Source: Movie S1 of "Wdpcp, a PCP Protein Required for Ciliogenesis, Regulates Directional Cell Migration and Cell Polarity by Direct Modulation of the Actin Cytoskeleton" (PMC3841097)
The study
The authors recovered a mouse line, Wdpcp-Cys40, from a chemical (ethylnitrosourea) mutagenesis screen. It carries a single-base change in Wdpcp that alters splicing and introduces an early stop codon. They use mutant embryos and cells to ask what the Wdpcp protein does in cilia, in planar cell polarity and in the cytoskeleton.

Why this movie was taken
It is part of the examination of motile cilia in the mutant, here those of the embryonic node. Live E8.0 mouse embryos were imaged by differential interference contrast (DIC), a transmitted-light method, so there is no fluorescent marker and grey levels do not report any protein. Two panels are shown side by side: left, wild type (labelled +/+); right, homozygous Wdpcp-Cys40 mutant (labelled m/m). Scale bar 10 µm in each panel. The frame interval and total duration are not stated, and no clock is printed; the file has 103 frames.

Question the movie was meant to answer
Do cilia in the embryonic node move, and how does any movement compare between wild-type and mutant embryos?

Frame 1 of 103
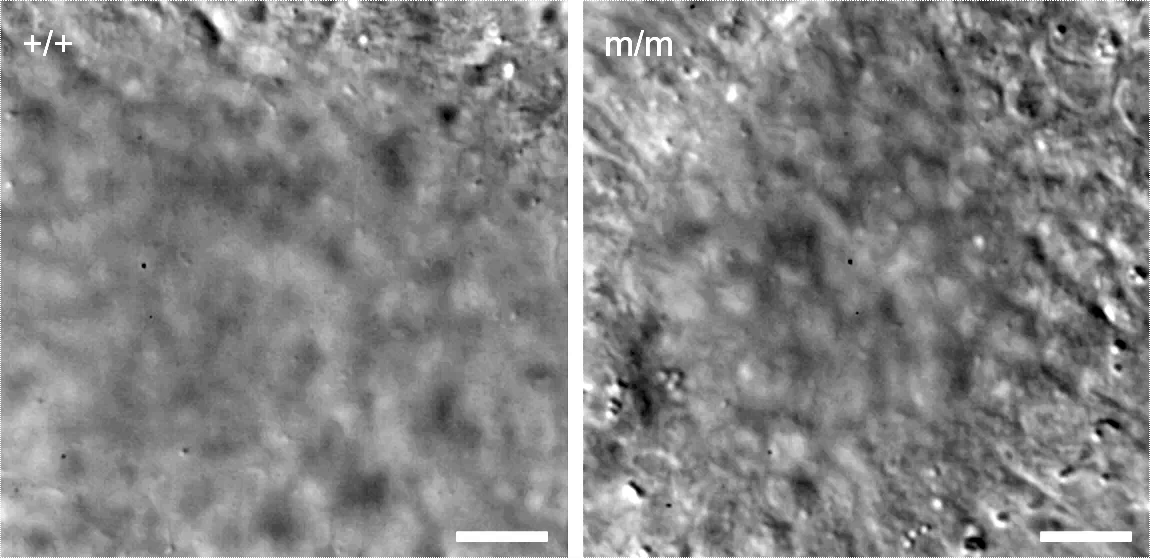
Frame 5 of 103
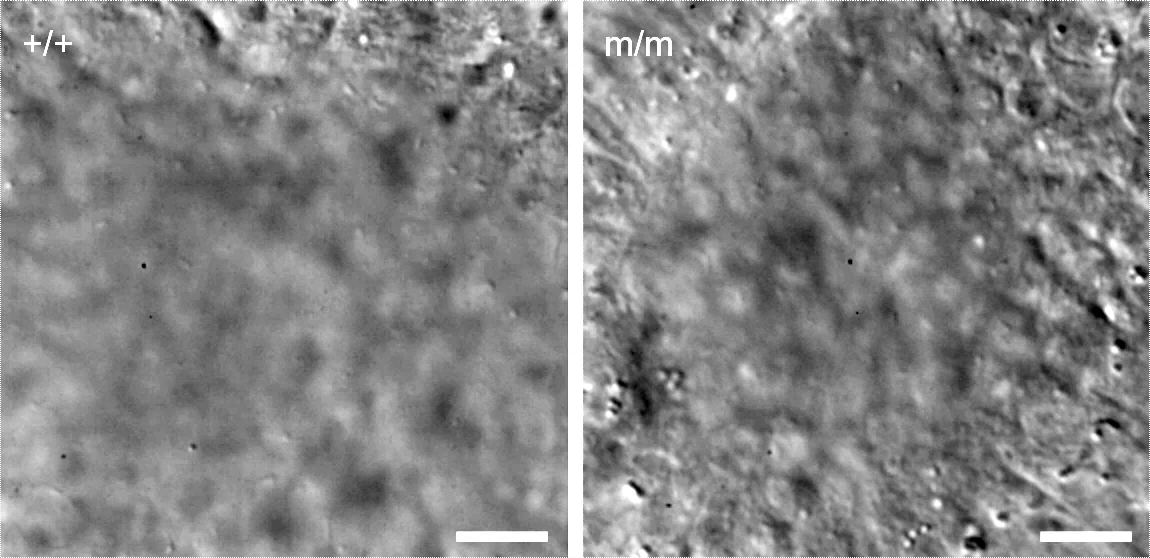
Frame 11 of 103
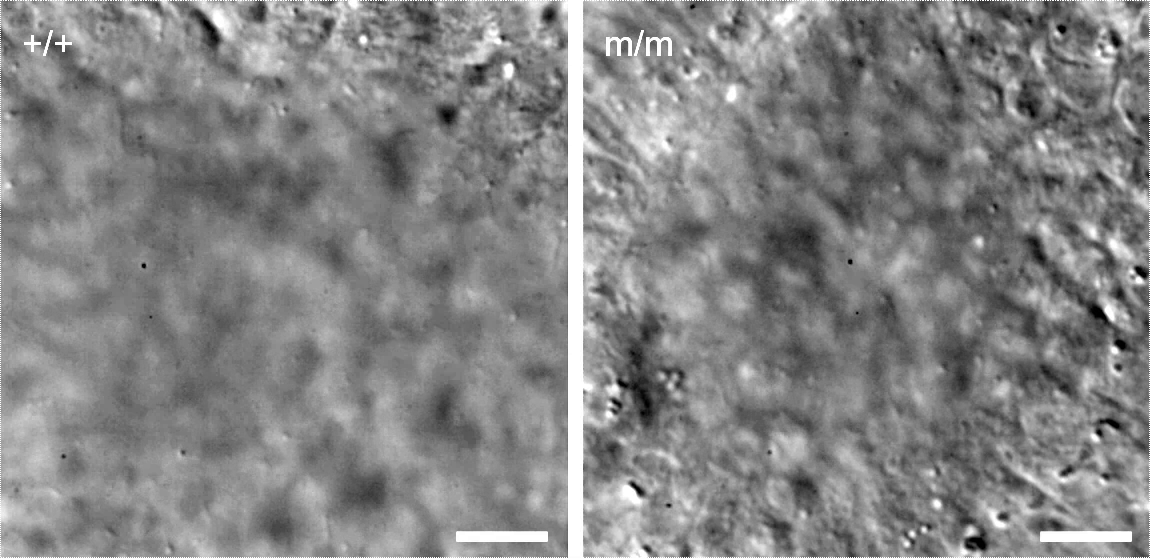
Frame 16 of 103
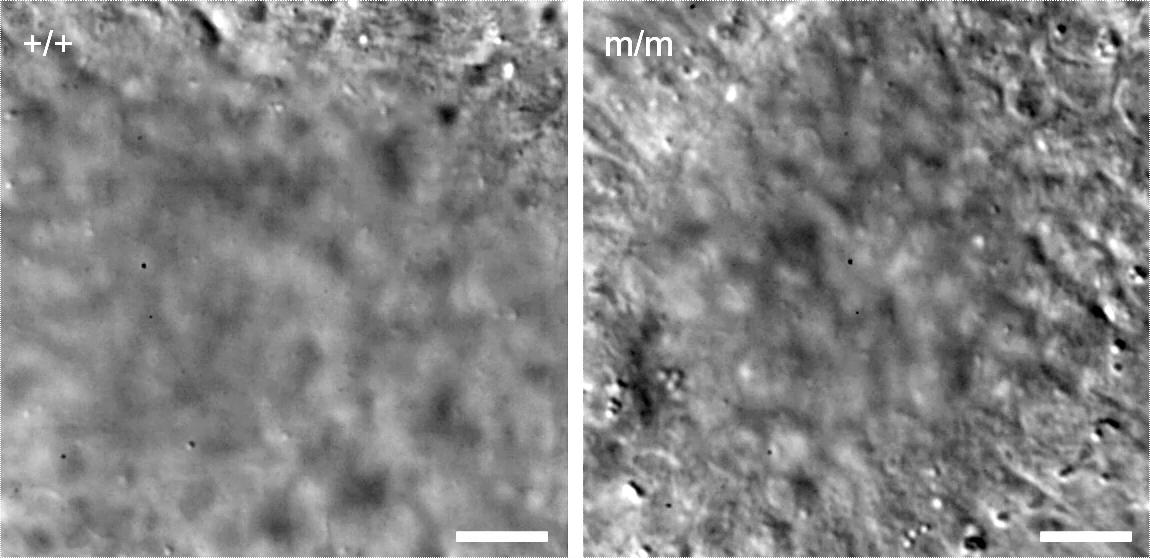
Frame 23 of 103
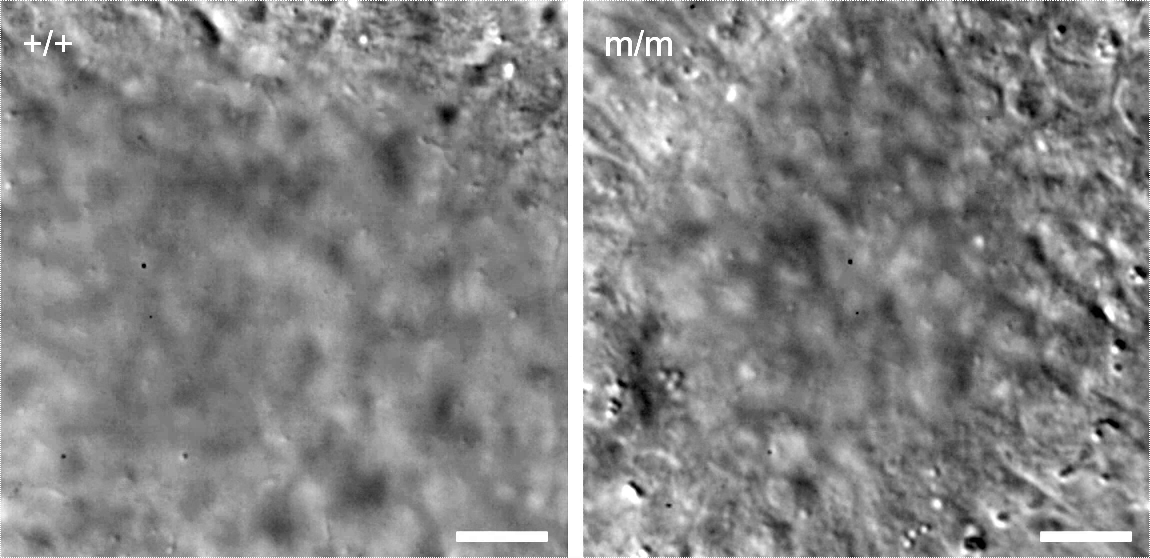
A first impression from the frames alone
Mutant cilia take more frames per turn, but the wild-type period may be partly halved. My notes and summary give a median repeat of about 21 frames at mutant sites and about 13 at wild-type sites. One mutant cilium stands upright near frames 5, 28, 50, 72 and 93. Slower beating in the mutant would be a quantitative defect hidden behind the plain result that the cilia are motile. Two cautions apply. A tilted cilium can cross the focal plane twice per turn, so a wild-type 10-frame repeat could be half of a 20-frame turn. The frame interval may also differ between panels. The wild-type speck loops every 14-16 frames, which, if a cilium drives it, is a separate hint that the true wild-type cycle is nearer 15 frames.

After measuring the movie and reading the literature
Mutant node cilia turn slower in this movie
In a movie offered as evidence of normal motility, 55 moving sites in one Wdpcp-mutant embryo take about 21 frames per turn against about 14-16 at 24 sites in one wild-type embryo; this is not a half-turn counting error, but with one embryo per genotype and no stated frame rate or temperature it cannot be assigned to the gene.

What cannot be tested comes first: the movie has one embryo per genotype and no stated frame rate or temperature, so it cannot show that the mutation slows cilia.

Cilia of the mouse node rotate like tilted cones and push fluid leftward. The paper uses this movie to say they move similarly with and without Wdpcp. The first reader counted more frames per turn in the mutant and worried that the wild-type count was a half turn.

The count holds. After correcting image shake, 24 of 70 wild-type sites repeat at a median of 14 frames and 55 of 80 mutant sites at 21. A looser selection gives 14 against about 23. Both recordings shake every 10.6-10.9 frames while the printed labels stay still, and this shortened the wild-type figure. Leaving the shake band out gives 14.5-18 against 20.7-23.5 frames. Two bright-site subsets have ratio intervals that just include 1 (0.98-1.74 and 0.96-1.68), so the size is soft, and the two distributions overlap.

The half-turn worry fails. Odd and even repeats look alike, unlike simulated double crossings seen at separate places. Crossings at one place would escape that test, so I checked direction of motion. It agrees at the assigned period at 24 of 24 wild-type and 55 of 55 mutant sites, reverses half a period later, and is near zero in static patches. A simulated half-turn error gives the opposite sign. The video's 24-frame keyframes do not set the mutant phase, and mutant rim and pit cilia agree.

Slower in seconds is an inference. Similar vertical shake argues for equal frame rates only if one vibration drove both recordings. A second, 2-frame alternation may come from shared processing, and I do not use it.

The cause is untested. Cooling from 37 C to room temperature slows mouse tracheal cilia from 18.2 to 12.6 Hz, the proportion seen here. Stage and individual variation are uncontrolled. A gene effect has precedent in human nasal cells after WDPCP silencing, the nearest paper. Against it, node cilia look normal by SEM, and flow and laterality are reported normal. Zebrafish panels are mixed: two of five morphants longer than control, one shorter.

The source passages and figures read give no node beat frequency. Verdict: frame count confirmed, half-turn caution rejected, frame-rate caution only partly answered, genotype claim unproven.

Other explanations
1. Genotype slows node cilia, about 20%. For: size of gap; WDPCP silencing slows human nasal cilia (PMC7882705). Against: n=1 embryo each; normal SEM shape and length (Fig S1C,D); effective flow stated as unpublished data and no laterality defects.
2. Unequal frame rate or dropped frames, about 10-15%. For: rate not stated. Against: similar vertical shake; no exact duplicate frames. The 2-frame alternation is correlated between panels (x r=-0.83, y r=-0.62). Two equal tones would correlate anyway, but a shared processing origin is not excluded, so I do not use it.
3. Half-period error in wild type, about 2%. If true the gap would vanish (doubling gives 19.6-22.7), but odd-even and direction tests reject it, 24/24 sites.
4. Shake contaminating weak wild-type sites: real, enlarges the gap; removing it leaves ratio 1.3-1.5. Residual local shake is not fully excluded at weak 10-12-frame sites.
5. Sampling: wild-type cilia are resolved mainly at the rim. Mutant rim and pit agree (21.9 vs 21.6; Spearman 0.04, p=0.79), which argues against position. The lower wild-type pass rate (24/70 vs 55/80) could still bias which cilia are counted.
6. Keyframe period: rejected.

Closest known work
Nearest: PMC7882705 (opened): WDPCP silencing in human sinonasal cells lowers beat frequency, with fewer, shorter cilia. Same: less WDPCP, slower cilia. Differs: human multiciliated airway cells. Left as new: only a frame-count difference in single-cilium mouse node cells, one embryo per genotype.
PMC4199259 (opened): cooling slows mouse tracheal cilia by the same proportion, no mutation.
PMC6124027 (opened): model assuming 10 Hz node rotation.
PMC2427182 (opened): Tbx6 mutant node, fewer regularly beating cilia.
PMC12673966 (opened, keyword search only): Wdpcp-Z11 mouse, no match for node, motile or beat.
PMC3841097 (source, opened): similar motility, no frequency found.
Open papers only; not exhaustive.

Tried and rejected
Uncorrected autocorrelation, 13 vs 22 frames, contained a 10-frame shake component. Keyframe locking, half-turn locking, rim-versus-pit position and duplicate frames tested and rejected. Scalar contrast rarely showed half-lag peaks (1/24 wild type, 5/55 mutant). The 2-frame alternation was dropped as a frame-rate clock. The speck was dropped as a clock (noisy). No Hz value derived: no frame rate given.

